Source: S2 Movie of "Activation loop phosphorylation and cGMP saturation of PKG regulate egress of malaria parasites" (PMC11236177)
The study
The authors replace PKG in Plasmodium falciparum blood stages with mutant forms and test what the known phosphorylation sites do. Replacement is switched on by rapamycin (RAP); DMSO is the control. Schizonts are the late stage inside red blood cells, containing daughter merozoites that leave by rupturing the host cell (egress).

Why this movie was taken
It compares two treatments of the pkgΔPhos line in one field. RAP-treated parasites make PKG with all seven phosphosites changed to alanine, fused to eGFP (green). DMSO-treated parasites keep unmodified PKG without eGFP and are seen only in DIC (grey). Single panel, DIC with green overlaid. According to the methods, DIC images were taken every 10 s for 30 min and fluorescence only every 2 min, so green may lag behind the grey image. No clock is printed. Scale bar 10 µm.

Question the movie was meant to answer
What happens to green and non-green schizonts over the recording, and do the two groups behave alike or differently?

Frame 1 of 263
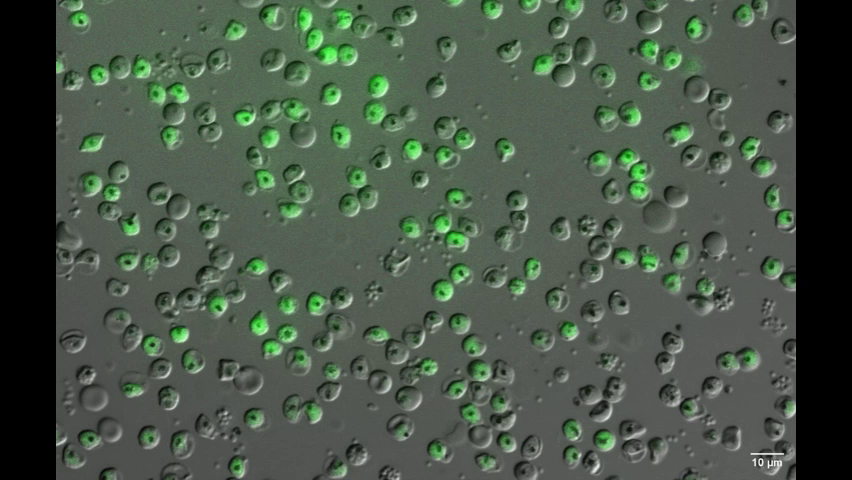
These are *Plasmodium falciparum* schizonts, each packing daughter merozoites into a parasitophorous vacuole inside a red blood cell. The dark spot in most of them is haemozoin, the crystalline residue of digested haemoglobin, and the smooth cells without it are probably uninfected. From other work, rising cGMP activates PKG, which triggers calcium release and discharge of the protease SUB1. The vacuole membrane then breaks, followed by the red cell membrane, and the merozoites escape. The experiment asks whether PKG can still drive this sequence with all seven phosphosites changed to alanine.

Both populations start largely intact. The eGFP-positive schizonts carry the mutant kinase, so RAP-induced replacement has worked in them. Their signal fills much of the parasite and spares the haemozoin, as expected for a mainly cytosolic protein. Unlabelled schizonts should be the DMSO controls, although faint cells are harder to assign.

The cells are not perfectly synchronous. Some schizonts in both groups already show distinct merozoites in a flower-like arrangement, probably close to egress. Small free bodies and loose clusters nearby suggest that some unlabelled parasites have already ruptured. One frame cannot show whether the mutant parasites are competent to egress; that depends on whether the intact labelled cells open, and when.

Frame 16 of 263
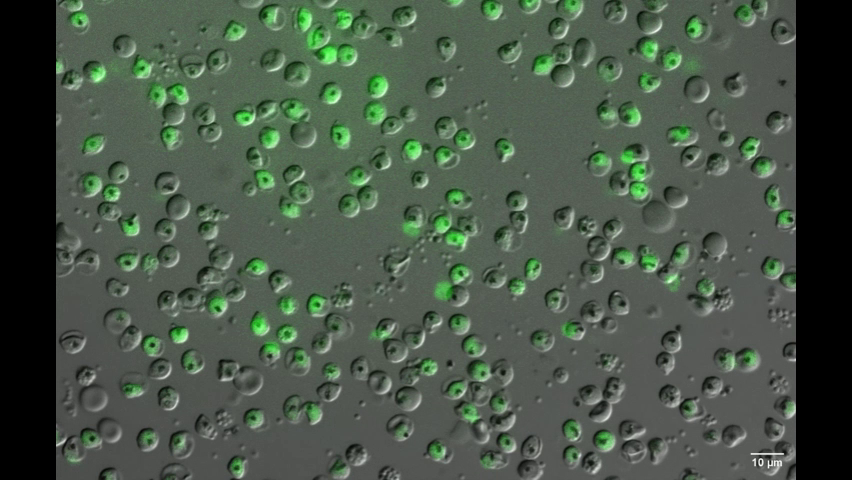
An unlabelled schizont, presumably a DMSO control, completes egress in this interval. The intact cell beside a labelled neighbour, near the centre of the field, gives way to a tight cluster of separate merozoites, so both the vacuole and red cell membranes have probably broken. Its labelled neighbour stays whole. Close by, merozoites from an earlier rupture loosen and scatter.

I see no labelled schizont clearly rupture. In several, eGFP appears to lie beside the cell, but this is not PKG leaking out: the intact parasite, with its haemozoin, has moved since the last fluorescence image, leaving outdated signal at its old position. These shifts are probably passive, from loosely settled cells drifting or being jostled.

One new control rupture shows that conditions permit egress, but it is too little to say that parasites with phosphosite-mutant PKG are slower. Labelled schizonts may simply be slightly less mature.

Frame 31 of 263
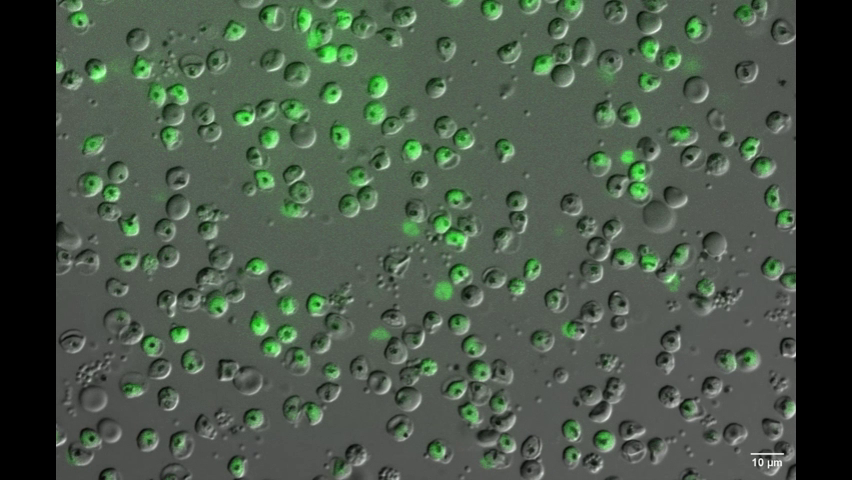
Another unlabelled schizont, presumably a DMSO control, egresses near the left edge of the field. It stays whole, with daughters already visible, until frame 23, and in the next image, at frame 24, it is a crowd of merozoites that goes on spreading. Both enclosing membranes have therefore failed, and the abruptness fits stored tension in the host membrane being released. A second unlabelled schizont, near the lower edge at right, changes in the same step: its oval, smooth-rimmed body becomes a flower of distinct daughters around the haemozoin, with part of the host rim still outside them. That fits vacuole breakdown inside a red cell that has not opened, although a cell tipping over could look similar.

I see no clear rupture of an eGFP-positive schizont. Several labelled parasites with flower-like, segmented merozoites remain compact, so immaturity alone explains their delay less well, though an unlabelled flower-stage schizont right of centre also holds. A failure to trigger egress is possible, but the count is still small.

Patches of eGFP stay fixed while intact parasites drift farther from them, supporting outdated fluorescence over leakage. Some apparently unlabelled cells are thus displaced mutants, and must be traced back before being counted as controls.

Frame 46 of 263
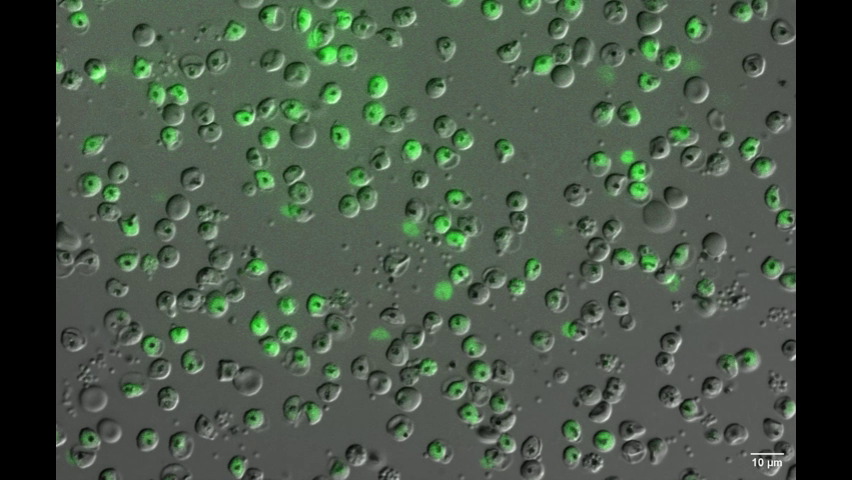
The main process in this interval is merozoite dispersal from hosts that have already opened. Free parasites spread farther around the collapsed remnant in the middle of the field, and the crowds near the left edge and beside the labelled schizont at the right loosen into separate cells. This gradual drift contrasts with the abrupt opening seen earlier and is probably mostly passive. Left of centre, the daughters of the control that opened by frame 16 shift and loosen against the labelled schizont beside it; that labelled cell itself stays whole.

I see no clear opening of an eGFP-positive schizont. Segmented ones stay compact, which fits a block or delay upstream of vacuole rupture, though one unlabelled flower-stage schizont also holds. A merozoite cluster at lower right, already loose before this interval, carries a faint signal. It lies mostly over the haemozoin and is far weaker than in labelled segmented schizonts, so this is more likely an earlier control egress than a mutant one. The displaced eGFP patches still have not refreshed, so DIC must decide membrane rupture.

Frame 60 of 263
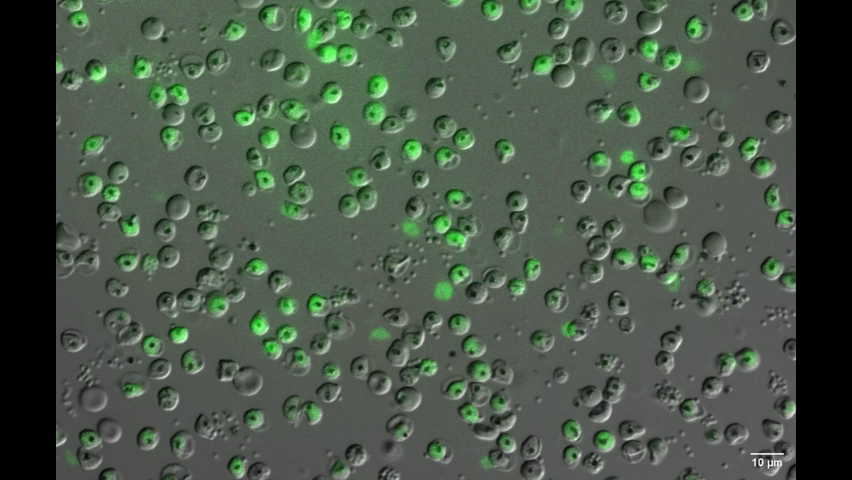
Two more unlabelled schizonts, presumably DMSO controls, egress in this interval. One, right of centre beside a labelled parasite, stays whole until about frame 53 and is a cluster of merozoites by frame 55. The other, farther down and right, goes from a compact flower-like schizont to loosened merozoites. In both, the vacuole and red cell membranes have probably failed, so flower-stage controls can go on to open. Merozoites from earlier ruptures disperse further, most clearly at lower left.

I still see no clear rupture of an eGFP-positive schizont. Segmented labelled cells remain compact, and the one touching the first new rupture stays intact, so a neighbour's opening does not set it off. This growing contrast fits a delay or block before vacuole rupture, perhaps because mutant PKG is activated less effectively; at least one unlabelled flower-stage schizont also holds.

One displaced schizont drifts back beneath its fixed eGFP patch, further evidence that such patches are old signal rather than leaked kinase.

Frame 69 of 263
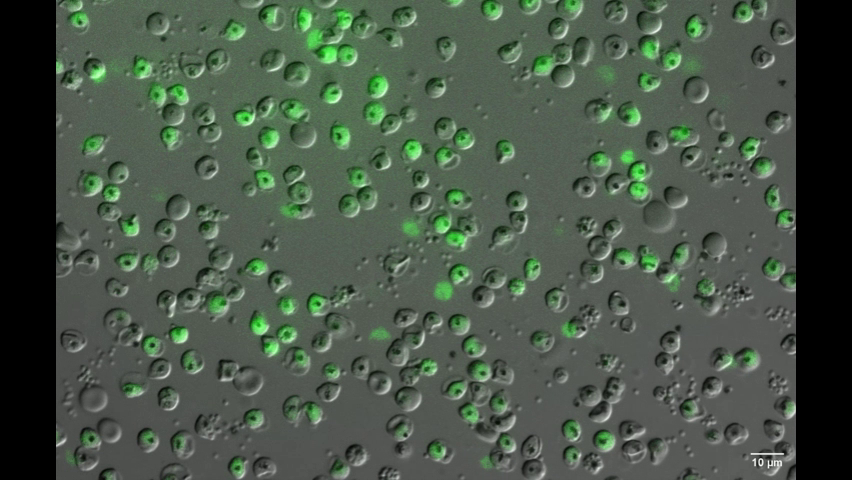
Another unlabelled schizont, presumably a DMSO control, egresses at upper right. It stays round and packed with visible merozoites until frame 68, and in the next image, at frame 69, its daughters lie scattered over an area wider than the parent cell. Scatter within a single image step fits sudden failure of a red cell membrane under tension; the slower loosening of older clusters, such as the one at lower right, is probably passive drift. Its packed look beforehand may mean that the vacuole had already broken, but DIC here cannot separate that from a late segmented schizont.

I see no clear opening of an eGFP-positive schizont. Labelled parasites near this rupture stay whole, as do segmented labelled ones elsewhere, so the mutants still appear held before membrane rupture. This fits weaker PKG signalling to SUB1 discharge, though the movie reports neither kinase activity nor SUB1. An unlabelled flower-stage schizont right of centre also still holds, so controls vary in timing too.

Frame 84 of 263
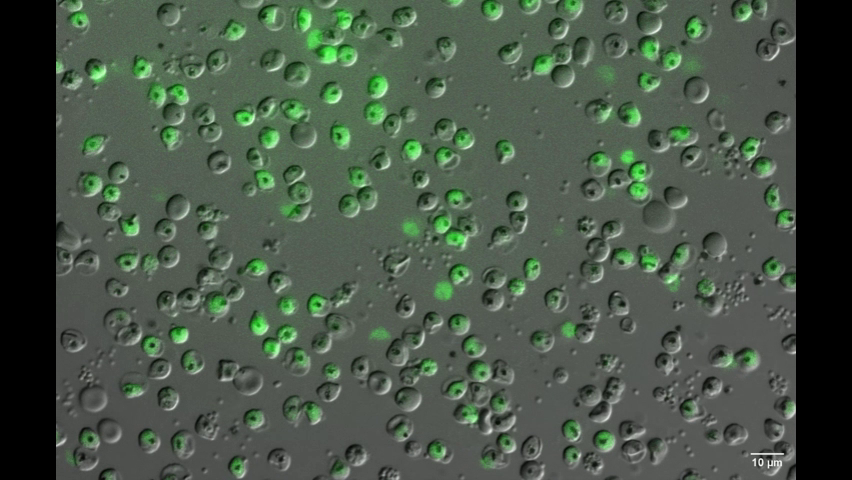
Egress pauses in this interval: I see no clear new rupture in either group. The main change is among merozoites already released, with the group freed at upper right thinning and drifting apart, while older clusters loosen only slightly. Controls probably reach the cGMP-PKG trigger at different times, so a short gap between openings is expected and does not show that egress has stopped.

The eGFP-positive schizonts stay closed, including several with distinct, segmented merozoites, so the mutants look held before vacuole rupture despite having built daughters. Unlabelled flower-stage schizonts right of centre and near the lower edge also hold, so this interval alone does not separate the groups.

Beside a ruptured cluster right of centre, one intact schizont slides away from its eGFP patch, which stays put. The displaced patches have not refreshed across many frames, so eGFP here marks where mutants were earlier rather than current PKG location.

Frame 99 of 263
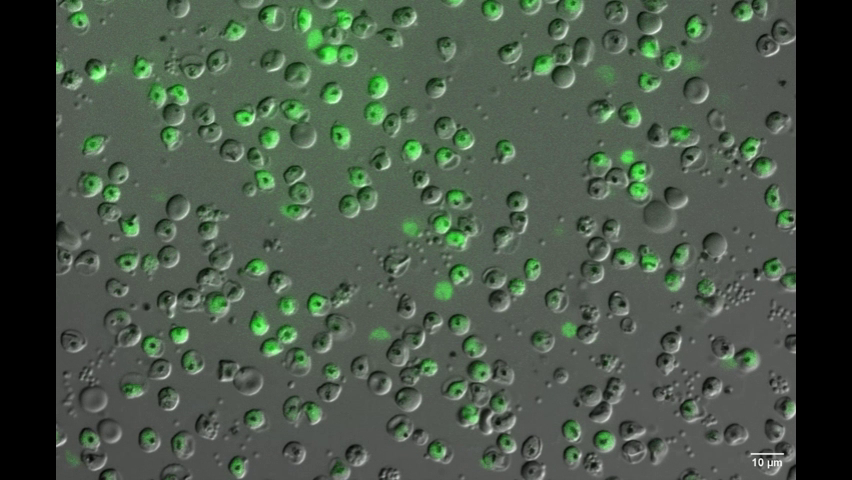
Egress stays paused: I see no clear new rupture in either group. The merozoites freed earlier barely spread further, and the large crowd at right keeps much the same extent. Once the burst of release is over, they probably settle on the dish and drift only slowly.

The eGFP-positive schizonts remain closed, including segmented ones beside that crowd. This fits mutant PKG failing, or taking longer, to trigger vacuole rupture. Because controls are quiet too, the interval adds little to the comparison.

The unlabelled rosette right of centre also holds. Its daughters have stayed packed around the haemozoin, within the same outline, since the recording began. No separate smooth host outline is visible, so the red cell membrane may be drawn tightly over them after vacuole breakdown, or they may be free and stuck together.

Intact parasites keep drifting relative to the old fluorescence. One right of centre comes to lie under its eGFP patch while another, lower right, slides off, so neither change reports kinase movement or loss.

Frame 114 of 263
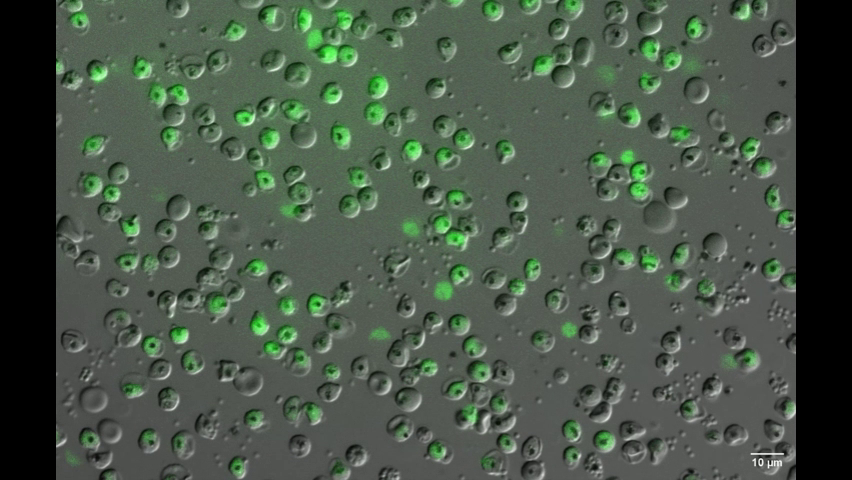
The lull continues: I see no clear new rupture in either group, so this interval adds to the time mutants have stayed closed but does not sharpen the contrast with controls. The eGFP-positive schizonts keep their outlines, including segmented ones beside the released merozoites at right, consistent with daughters that are formed but still waiting for vacuole rupture. Controls that responded to the cGMP-PKG signal early have probably already opened, leaving later or non-egressing cells.

Merozoites already free regroup rather than multiply. Part of the crowd at right draws into a clump, and the group at lower left packs more closely with about the same number of bodies, probably through drift, settling and sticking together.

One labelled schizont just left of the right-hand crowd seems to lose signal from half its body, but its haemozoin-bearing cell has slid sideways, intact, from the old fluorescence. Another left of centre does the same. Neither is leakage or egress.

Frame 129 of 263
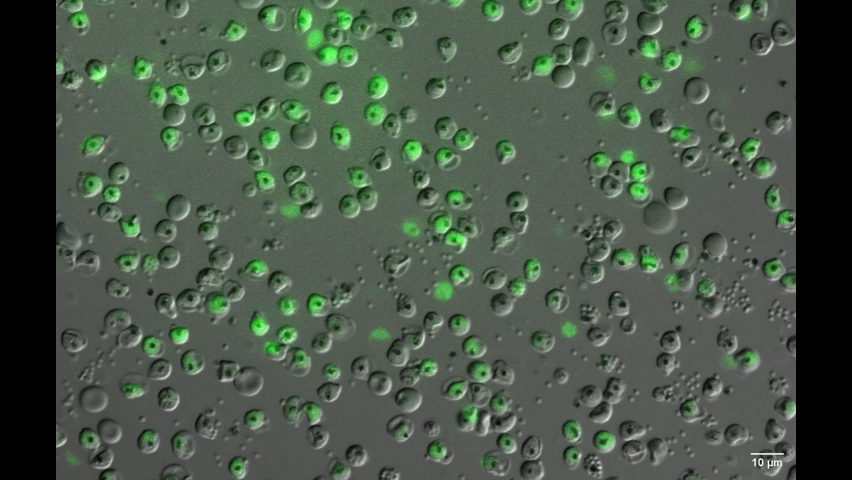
The lull ends: an unlabelled schizont right of centre, presumably a DMSO control, releases its daughters. It remains a compact rosette around its haemozoin until frame 120, as it has since the start, and in the next image, at frame 121, separate merozoites lie loosely beside the neighbouring red cells, leaving the haemozoin behind. So long a hold followed by scatter in one image step fits a vacuole that had already broken and a red cell membrane that kept the daughters in until now, better than adhesion gradually failing. The faint eGFP patch beside it belongs to a different schizont that drifted away, so control identity is likely.

In the same step, the clump in the right-hand crowd spreads out again and the lower-left group loosens a little, as free merozoites shift passively.

The eGFP-positive schizonts, including segmented ones just below the new release, show no clear opening. The contrast still favours a delay or block before membrane rupture in mutants.

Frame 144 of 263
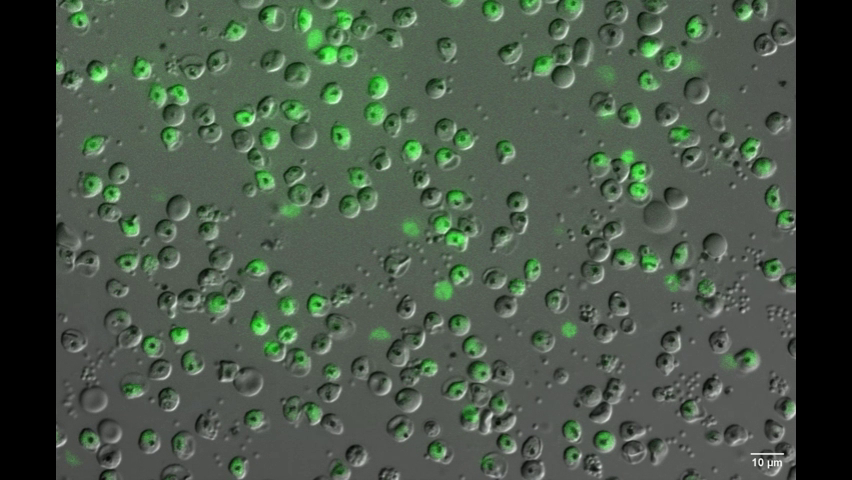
Egress quiets again: I see no clear new rupture in either group, and the only progress is among merozoites already free. Most of the daughters released right of centre in the last interval leave the spot, so that by frame 144 only a few remain near the dark haemozoin residue of their parent. The large crowd at right and the older clusters at lower left hardly move. Dispersal is thus fastest just after release, as expected for merozoites pushed out by an opening host cell that afterwards only drift and settle.

The eGFP-positive schizonts stay closed, including segmented ones with daughters arranged around the haemozoin. That extends the time mutants have gone without visible membrane rupture, consistent with phosphosite-mutant PKG failing or being slow to trigger egress, but controls are quiet too, so the contrast does not grow. Several intact unlabelled cells, such as one near the lower edge left of centre, simply shift position. The fixed eGFP patches still have not refreshed, so they show earlier positions, not kinase release.

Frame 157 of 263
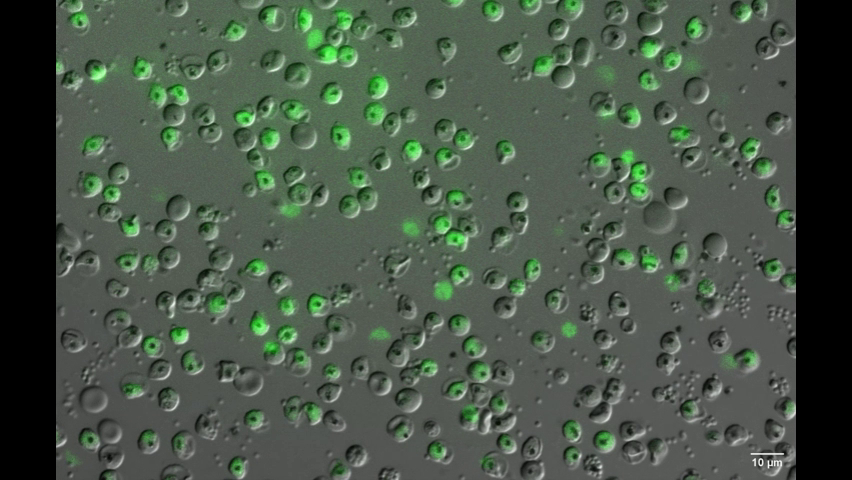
Egress stays quiet: I see no clear new rupture in either group. The few daughters still near the haemozoin residue right of centre keep a loose arrangement, and the large crowd at right barely changes extent, so these merozoites have probably settled rather than still being pushed apart. Most controls able to respond to the cGMP-PKG signal early have probably done so, and the unlabelled schizonts still intact may be later or non-egressing cells.

The eGFP-positive schizonts keep their outlines, including the segmented one touching the crowd at right, whose daughters remain packed around haemozoin. Mutant parasites have therefore built merozoites but not visibly freed them, which still fits a delay or block before membrane rupture without adding to the contrast.

One unrefreshed eGFP patch right of centre has a lobed outline, so it probably records a segmented mutant. That mutant can be traced: it has slid off the patch and lies close by, whole, with its haemozoin. The free merozoite rosette beside it came from the unlabelled neighbour that opened by frame 54, so the pair shows the contrast directly.

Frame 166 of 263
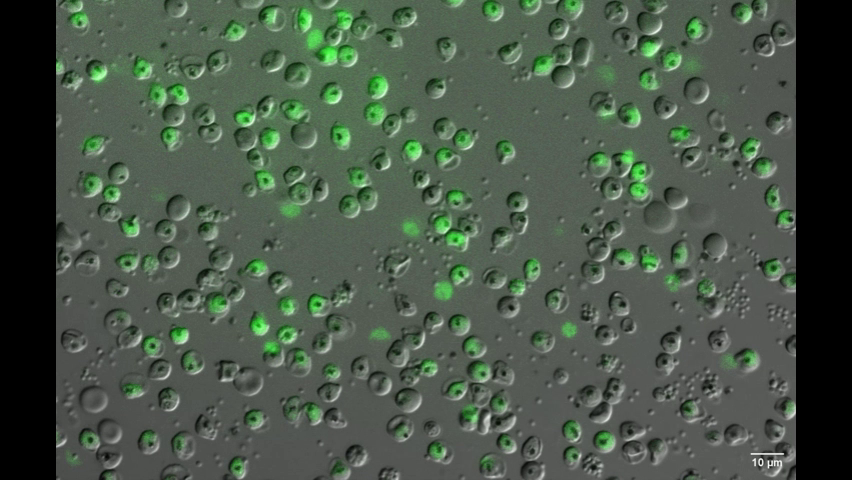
Egress resumes here: an unlabelled schizont at lower right, presumably a DMSO control, opens beside the crowd freed earlier. It keeps a smooth outline with off-centre haemozoin until frame 165, and in the next image, at frame 166, separate daughters crowd around the haemozoin in its place. Both the vacuole and red cell membranes have probably failed, and no intermediate flower stage is resolved, so the two breaks either came close together or the first was not visible. A late control opening this way suggests that the long lull reflected staggered cGMP-PKG triggering rather than exhaustion of competent parasites.

The labelled schizont just below this cluster stays closed, as do the segmented eGFP-positive ones farther up. The mutants still fit a delay or block before membrane rupture.

An unlabelled-looking schizont near the middle becomes more angular. It traces back to an eGFP patch that it left early on, so it is a displaced mutant, and it sheds no merozoites.

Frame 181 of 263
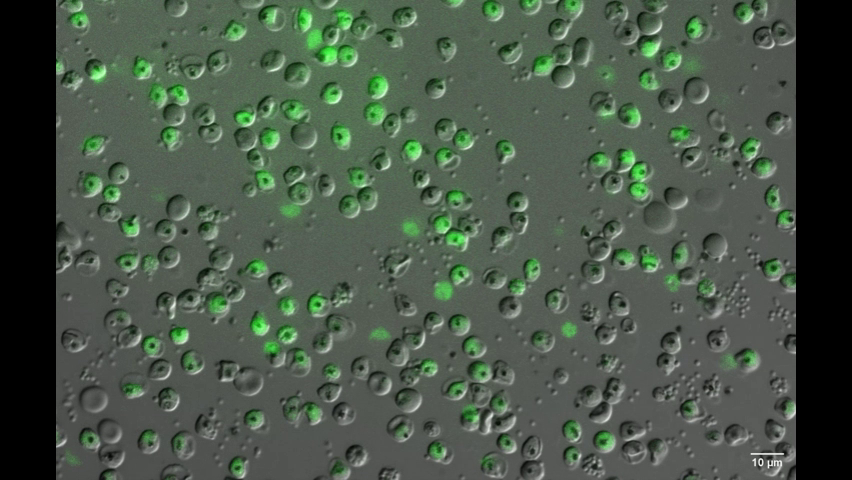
Egress quiets again: I see no clear new rupture in either group. The daughters of the control that has just opened at lower right draw into a rosette around their haemozoin and do not regain a host outline. They barely spread, so they probably still stick to one another or to residual host material. The older crowds nearby also hold much the same extent, as expected for merozoites that have settled.

The eGFP-positive schizonts remain closed, including the segmented ones, whose daughters stay packed around haemozoin. This lengthens the time mutants have gone without visible membrane rupture and still fits a delay or block upstream of it, but quiet controls leave the contrast unchanged.

In the labelled group at upper right, an unlabelled schizont that has crept up from below lies under a vacant eGFP patch by frame 181. It only looks labelled: the mutant that made this patch drifted off early and lies elsewhere, intact. The apparent brightening is neither new PKG nor a change in the kinase's location.

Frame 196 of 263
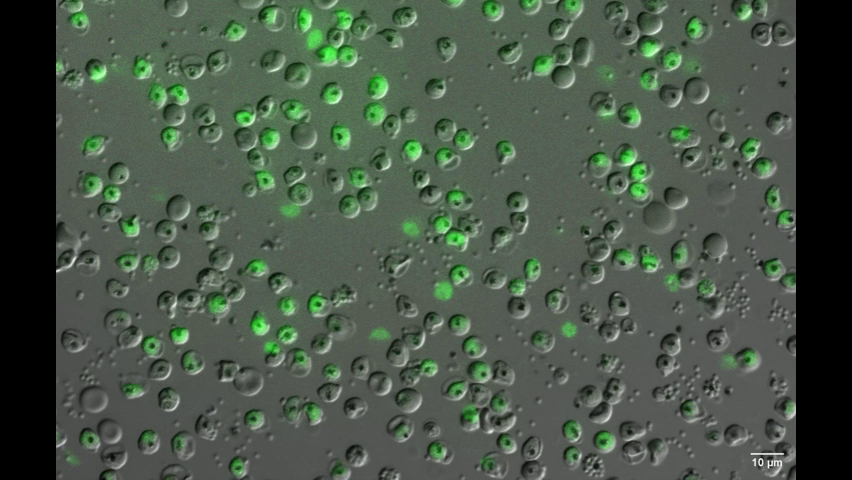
One schizont at the upper left edge, unlabelled or only faintly labelled and so probably a DMSO control, takes a late step towards egress. It keeps a rounded body with off-centre haemozoin until frame 188, and by frame 189 distinct daughters form a flower around the haemozoin, still packed together at frame 196. Segmentation cannot happen in one image step, so this fits the vacuole membrane giving way inside an unopened red cell, although a cell that turned over could look similar. No clear rupture occurs in either group.

Elsewhere parasites mostly move. Several intact unlabelled ones, including one near the bottom left of centre, slide about a cell's width or less without shedding daughters. The merozoite cluster beside a labelled schizont left of centre stretches slightly, and its labelled neighbour stays closed. The unlabelled rosette near the lower edge at right opens into a broader flower with no host rim left around it, so its daughters may by now be free but still attached around the haemozoin.

The eGFP-positive schizonts, including segmented ones, still hold their daughters. This continues to fit mutant PKG being unable or slow to trigger membrane rupture. Many unlabelled schizonts also remain whole, however.

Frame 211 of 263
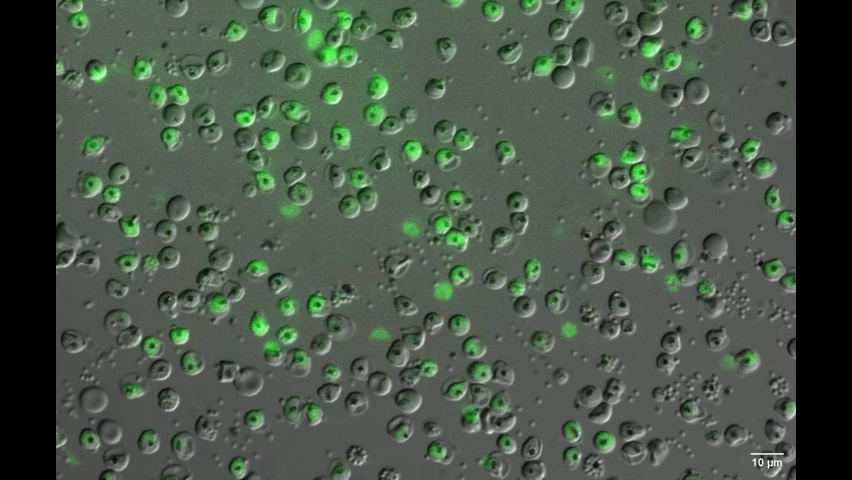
An unlabelled schizont near the lower edge, left of centre, probably a DMSO control, reaches a late step in egress. It keeps a smooth, shaded outline until frame 203, and in the next image, at frame 204, distinct merozoites form a flower around the haemozoin. Such an abrupt change is too fast for daughter formation. It fits the vacuole membrane giving way, perhaps with the red cell membrane too, but the daughters stay packed together, so I cannot tell whether the host has opened. A cell that merely turned over could also look like this, yet the schizont at the upper left edge made the same change shortly before and still keeps its flower, which makes chance tumbling less likely.

The eGFP-positive schizonts show no matching step, and segmented ones keep their daughters enclosed. Some controls are therefore still progressing while the mutants appear held upstream of membrane rupture.

In the group at upper right, the unlabelled schizont lying under the vacant eGFP patch slides partly off it, so that is movement, not kinase release. Merozoites already free hardly disperse.

